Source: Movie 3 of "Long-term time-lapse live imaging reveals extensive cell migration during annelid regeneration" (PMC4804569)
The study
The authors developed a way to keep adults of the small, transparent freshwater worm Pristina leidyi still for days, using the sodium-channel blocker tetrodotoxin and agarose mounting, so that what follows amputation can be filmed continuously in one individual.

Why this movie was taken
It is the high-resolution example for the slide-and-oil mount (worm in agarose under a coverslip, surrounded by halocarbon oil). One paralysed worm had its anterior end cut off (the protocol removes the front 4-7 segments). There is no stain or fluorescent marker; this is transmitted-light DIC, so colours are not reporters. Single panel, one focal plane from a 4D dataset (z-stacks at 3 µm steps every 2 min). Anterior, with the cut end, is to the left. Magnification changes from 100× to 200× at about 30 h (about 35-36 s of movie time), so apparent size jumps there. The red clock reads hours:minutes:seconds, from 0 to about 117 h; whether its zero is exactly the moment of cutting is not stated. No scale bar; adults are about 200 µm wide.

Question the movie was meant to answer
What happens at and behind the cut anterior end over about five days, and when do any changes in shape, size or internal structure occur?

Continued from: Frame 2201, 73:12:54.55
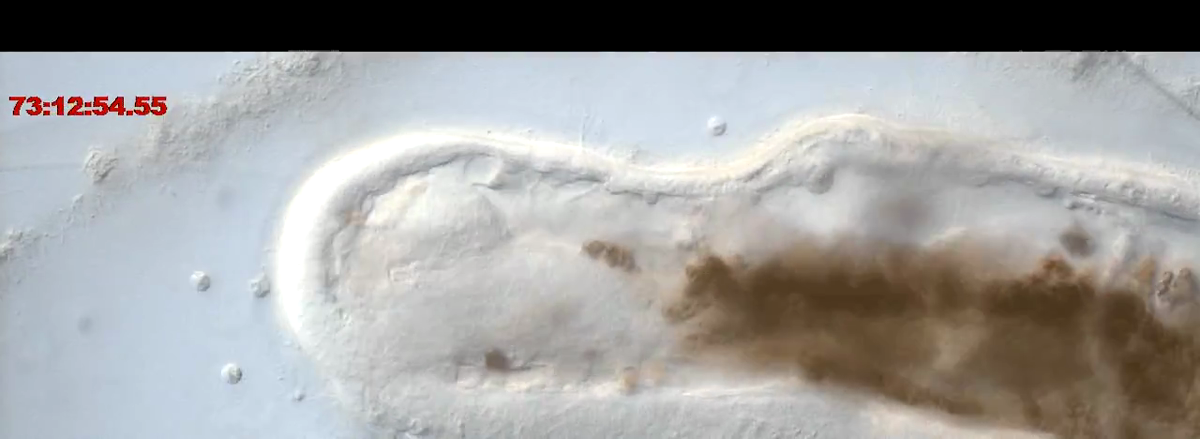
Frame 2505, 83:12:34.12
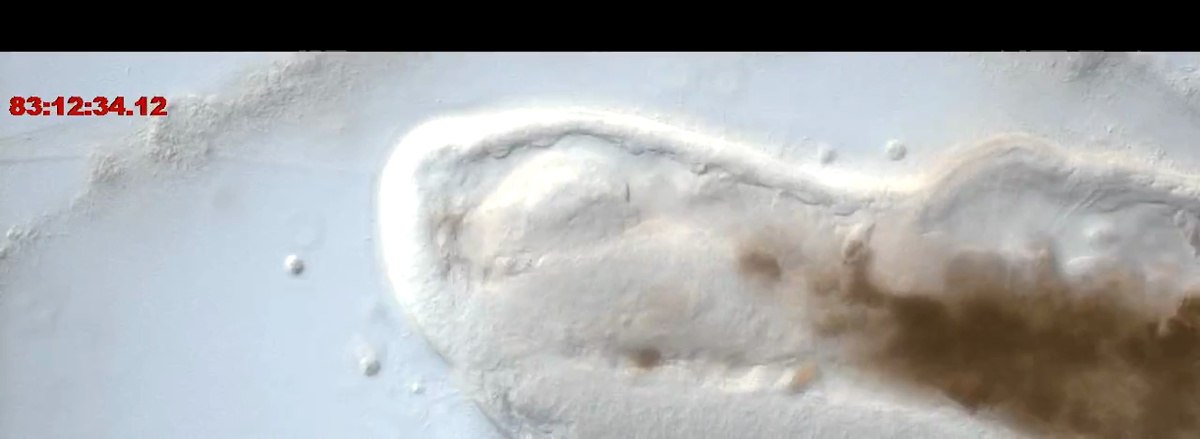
The regenerating front is sorting into separate organs. By 76:36 the rounded dorsal mass has a crisp border and a groove dividing it from a larger granular mass beneath, which leads toward the gut. This arrangement favours a brain rudiment above a regenerating foregut, and fine strands behind the dorsal mass could be muscle or connective tissue. A dorsal pharyngeal thickening remains possible.

The lobe lengthens a little further: its dense pigmented gut recedes, mostly by 76:36, leaving loose clumps, probably chloragogen cells, ahead of it, while the tip slips back more slowly. Then, between 80:12 and 80:48, the tip pulls back abruptly with the dorsal dip and hump, and it regains most of that length by 83:12. Muscle contraction, not loss of new tissue, explains the retreat.

At 81:36 a small knob projects from the dorsal front corner, although 12 minutes before and after only a blunt corner is seen, above an obliquely sloping face. Tissue could hardly grow and vanish that fast, so the knob is probably a standing bulge lying beside this focal plane, and may be an early prostomium, where *Pristina*'s proboscis forms. Contraction could also have exposed it briefly. No mouth or new bristles are recognisable.

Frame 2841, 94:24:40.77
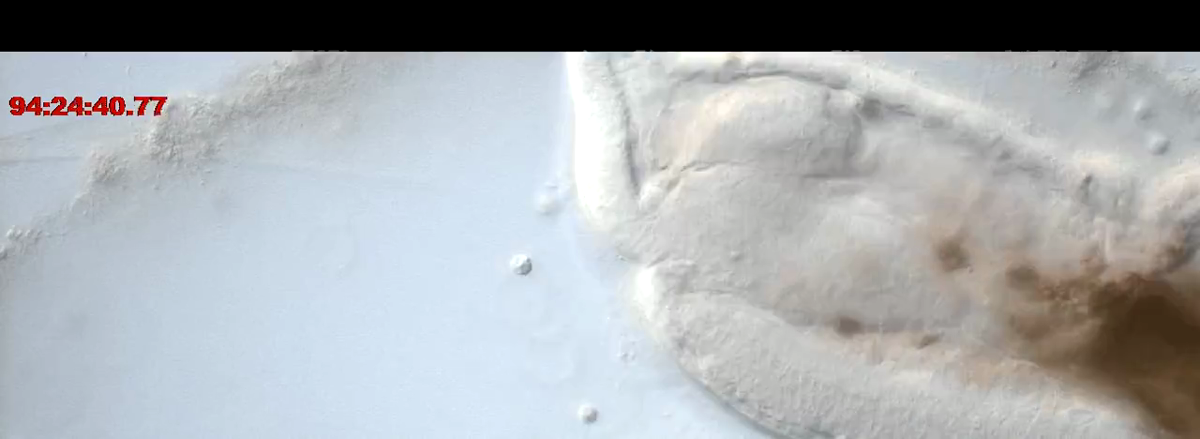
The regenerating front now has the layout of a head, with a probable mouth below a prostomial knob. From 87:00 a granular ventral fold, probably the future lower lip, has its own rounded front, separate from the foregut mass above it. At 92:12 a deep cleft opens between this fold and the front wall; by 92:24 it has closed to a groove, and at 94:24 it gapes again as the head contracts, with foregut tissue reaching the surface there. This fits a mobile mouth where foregut meets epidermis, though DIC cannot show an open passage.

The knob at the dorsal front corner comes back into view at 86:36, 89:12, 92:00 and 93:12, larger each time or nearly so, until it is a blunt lobe undercut on its dorsal side. Between those views only a pointed corner shows, so the knob lies partly outside that plane and is a lasting outgrowth: the early proboscis.

Coelomic space separates the front wall from the dorsal mass, with strands crossing it, probably muscle or nerve. The mass keeps its crisp border and gains a small round front lobe by 91:12. An inner oval inside a paler rind fits the neuropil and cell cortex of a naidid brain, and the front lobe's place matches their paired ciliary sense organs (PMC4424535), though neither is proven here.

After 93:48 the head pulls back strongly and tilts dorsally, its organs moving largely together, as body-wall muscle would do.

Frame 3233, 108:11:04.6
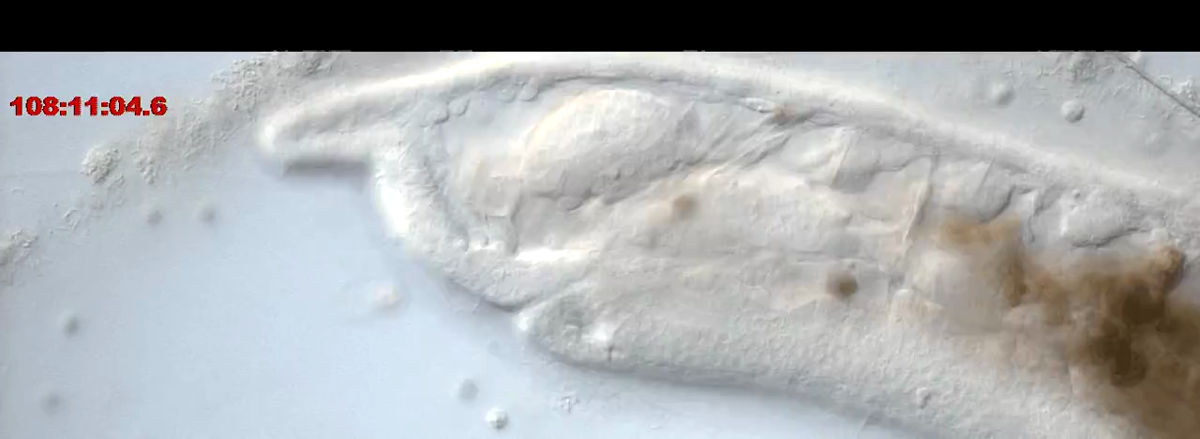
The regenerating head is shaping its proboscis, the outgrowth of the prostomium that marks *Pristina*, while its muscles make larger movements. The head re-extends after 94:24, then at 96:52 collapses into a blunt, out-of-focus mass pulled back by about a body width within 12 minutes. By 97:04 it is mostly out again with the mouth gaping, and it is fully extended by about 98:16, so the new tissues tolerate the strain. Longitudinal body-wall muscle is the likely driver.

The dorsal knob narrows into a nub at 101:28-103:47 and a slender, undercut finger by 105:59, when a thin wall can be seen around a hollow core and fine hairs project beneath it; the naidid prostomium carries dense sensory hair cells (PMC4424535). Shaping continues through changes of posture, so extension alone cannot explain it. Epidermal cell rearrangement, with or without division, probably narrows and lengthens it, helped by coelomic pressure.

From about 98 h the mouth persists as an oblique slit between the front wall and the lower lip, which supports a real mouth, though an open passage remains unproven.

Wider coelom surrounds the dorsal mass, now probably the brain. Beneath its front lobe a strand reaches toward the wall near the mouth and shows two limbs at 105:59, as paired nerve connectives or muscles would. The lobe's softer front at 108:11 fits a focal shift. Strands and septum-like partitions behind it suggest maturing musculature.

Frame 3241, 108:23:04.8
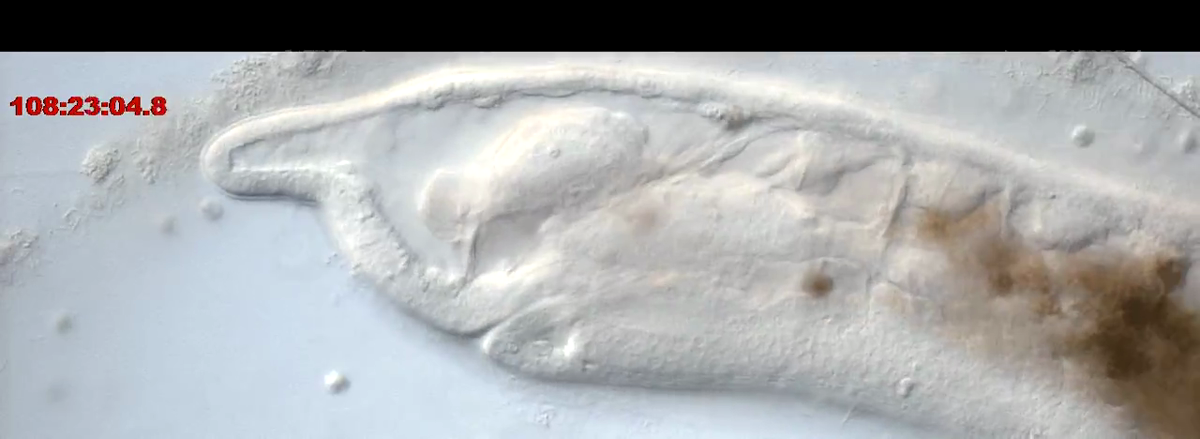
The regenerating head extends again, and its new parts keep their layout as it does so. Within 12 minutes the proboscis tip advances most, the mouth less and the septum behind the brain least, so the head is stretching rather than the whole worm drifting. Body-wall muscle relaxation and coelomic pressure are the likely cause. The proboscis is about as long as before, so this is posture, not growth.

A focal plane probably closer to the midline shows that the proboscis is hollow: a thin wall encloses a space continuous with the head coelom, which strengthens the idea that fluid pressure helps support it. The probable brain's rounded front lobe is crisp again, confirming that its softness at 108:11 was optical. A strand runs from beneath that lobe to tissue above the mouth, probably muscle or nerve.

The mouth slit can now be followed inward between the foregut tissue and lower lip, supporting a mouth–foregut connection, though not proving an open passage.

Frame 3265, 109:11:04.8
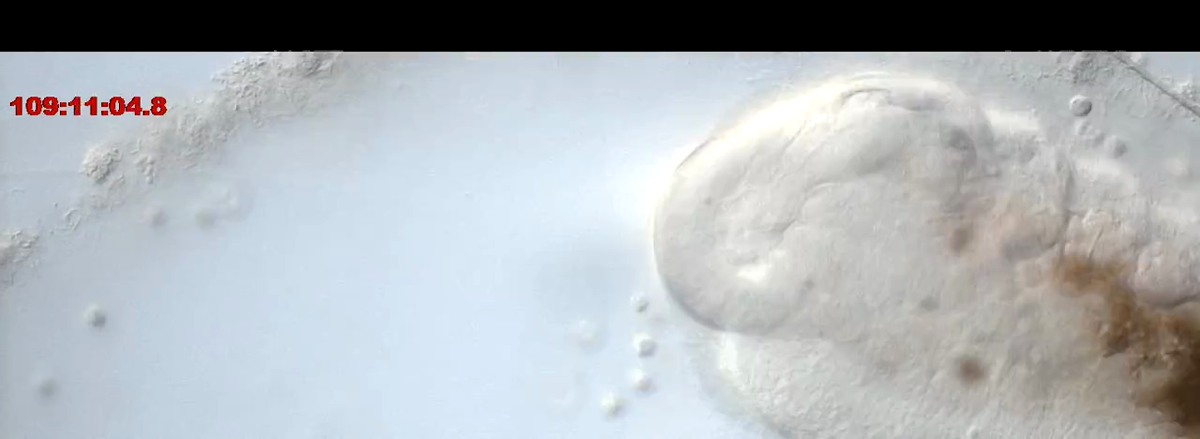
The regenerating head collapses backward in one abrupt contraction. Until 108:59 it extends slightly further, the proboscis tip advancing more than the mouth or septum. The proboscis briefly looks solid and reaches farther at 108:47, then shows its hollow core again, so the solid look was probably a more superficial plane.

By 109:11 the tapered head has become a blunt, rounded front, pulled back by more than a body width. The pigmented clump and gut front move back only about a third as far, so the head is compressed more than carried. Longitudinal body-wall muscle is the likely driver, showing that contractile force still reaches the new head despite tetrodotoxin; whether its new muscle or older muscle behind pulls is unclear.

A groove still separates the rounded front from the ventral lip tissue, probably the mouth. The proboscis and the brain's outline cannot be recognised, but folding, compression or tilt out of focus explains this better than loss. A faint blur ahead might be the proboscis outside the plane.

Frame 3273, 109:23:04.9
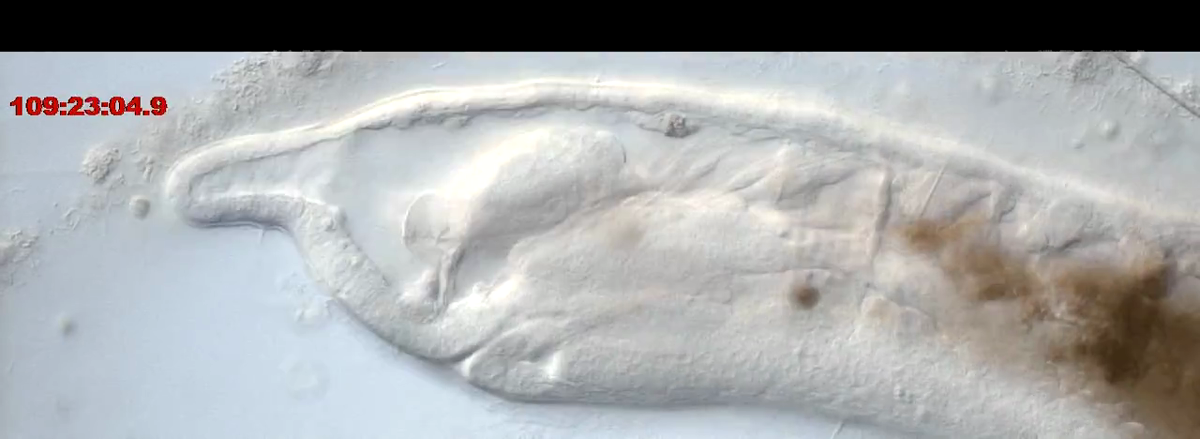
The regenerating head springs back from its collapse within 12 minutes, and its organs reappear in their former arrangement, so the contraction hid or folded them rather than destroying them. The front advances by more than a body width, while the pigmented clump and gut front move forward only about a third as far. The head therefore mostly stretches, mirroring the earlier compression. Relaxing longitudinal muscle probably lets coelomic pressure, perhaps with circular muscle, refill it: a wide fluid space again separates the thin dorsal wall from the probable brain.

The proboscis is again a slender, hollow finger, with fine tissue crossing its base, perhaps muscle or connective tissue. The brain's rounded front lobe and the strand running toward the mouth are also intact, so these new attachments tolerate large strain. The mouth slit again runs inward above the lower lip, though an open passage is still unproven. A septum and oblique strands behind the brain are taut, as expected when the head lengthens.

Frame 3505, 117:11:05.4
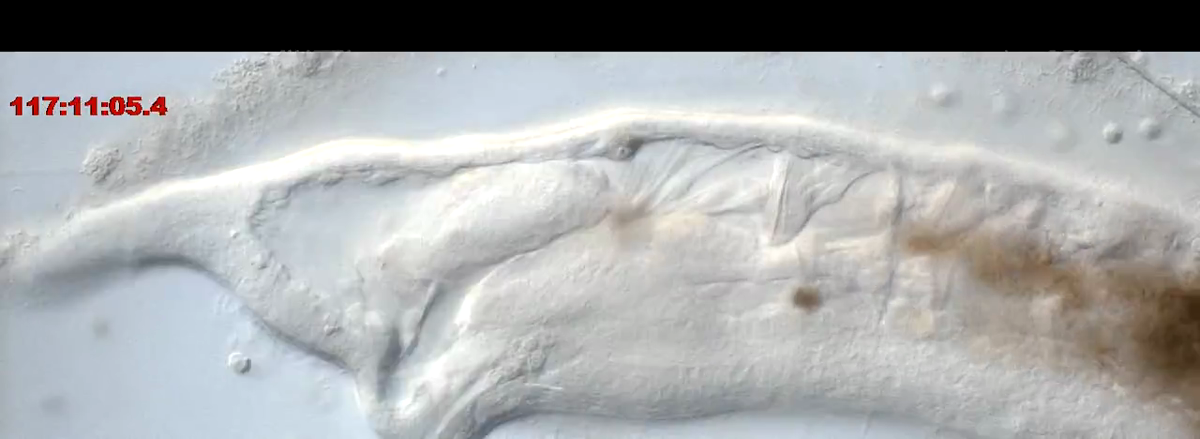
The regenerating head is lengthening, mainly by elongating its proboscis, although strong contractions keep interrupting. At 109:59 it collapses as completely as at 109:11, with the proboscis only a blur ahead; weaker retractions follow at 112:35 and 115:47, when the proboscis tilts out of focus. Each recovers within 12 minutes, so the muscles act in brief bursts despite tetrodotoxin.

Between them the hollow proboscis grows by about half, measured along its underside from 109:23 to 116:59, faster toward the end. The mouth moves forward about half to two-thirds as far as the proboscis tip and the pigmented clump behind barely moves, so this is not whole-worm drift. Because quick extensions left its length nearly unchanged, this slower gain probably includes tissue growth or epidermal rearrangement as well as muscular stretching. By 117:11 its tip reaches the edge of the view. Fine hairs along its underside are probably sensory.

The mouth notch opens into a cleft by 114:59, with the lower lip bulging ventrally and folds running inward behind it. Muscle action is likely, and feeding-like gaping is possible, but an open passage remains unproven.

The strand beneath the probable brain shows two limbs at 110:47, as the paired connectives around a naidid gullet would, though muscle remains possible. Fine fibres fan out behind the brain; in naidids, muscle ties the brain's rear edge to the dorsal wall (PMC4424535). The solid-looking proboscis and softened front lobe at 117:11 reflect a shifted plane.

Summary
The amputated worm closes its stump, then rebuilds a head while its muscles repeatedly deform it. The ragged cut becomes a smooth cap within about 24 minutes, too fast for cell division to be the main cause; muscle constriction and epidermal spreading are likelier. The severed gut folds and straightens through about 14 h while the body wall barely moves, so gut muscle is probably active. From 14:16, front-end contractions and recoveries show that paralysis is incomplete, but the cap survives them.

Pale tissue persists ahead of the gut from about 24 h. By 34-43 h a pale dome, probably remodelling gut, lies inside a thickening wall; a distinct lobe persists from 51:38 and is about 30% longer at 73 h than at 63 h. By 76:36 a dorsal mass, probably the brain, is separate from the foregut tissue. A prostomial knob is glimpsed at 81:36 and recurs, enlarging, from 86:36 to 93:12. A mouth-like cleft first gapes at 92:12. The knob narrows into a hollow finger by about 106 h and lengthens by about half between 109 and 117 h.

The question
The movie answers this partly: clearly for the order of visible changes, less well for onset times and cellular causes. The cut end rounds within the first hour, internal reorganisation is evident by 42:43, a lasting lobe by 51:38, internal organs by 76:36, a prostomial knob by 81:36-86:36, a mouth-like cleft by 92:12 and a finger-like proboscis by 105:59. A second paralysed worm filmed in the same study shows a similar sequence, with a knob at about 79-92 h and a finger by about 100 h after cutting. Both are slower than the 3.5 days by which adult form is reported as nearly complete in this species (PMC3464666); whether mounting, the drug or temperature slows them is not shown. Size is hard to judge, because contractions, refocusing and the 30 h magnification change alter apparent length; only relaxed postures are comparable. One DIC plane cannot show when proliferation or cell migration begins, whether the dorsal mass is neural, or whether the mouth is open. New segments were not established.

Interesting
1. The front contracts abruptly despite tetrodotoxin (14:16, 18:04, 22:16, 41:07, 72:24, 94:24, 96:52, 109:11, 109:59), with the near-total collapses coming after 96 h. Contraction is certain; its trigger is not. Drug loss, calcium-based excitability or new head nerve and muscle could explain it. Replenishing the drug, blocking calcium channels and imaging muscle calcium would help separate these.

2. Pigmented gut recedes as pale tissue forms ahead of it, leaving loose clumps (42:43, 73:12, 117:11). *P. leidyi* regrows at most four head segments and remodels old ones if more are lost (PMC5051023), so old gut may lose its probable chloragogen coat and become foregut, or new cells may be added. I am fairly confident of the pattern, but not of cell origin. Lineage labelling, EdU pulses and foregut markers would test this.

3. The proboscis begins as a knob about a day before it is a finger, is hollow by 105:59, and regains its shape after each collapse (109:11, 109:59). Coelomic pressure may help extend it, with growth or cell rearrangement supplying tissue. Recovery is clear; the mechanism is moderately likely. Releasing pressure by puncture, blocking proliferation and tracking labelled epidermal cells would separate these contributions.

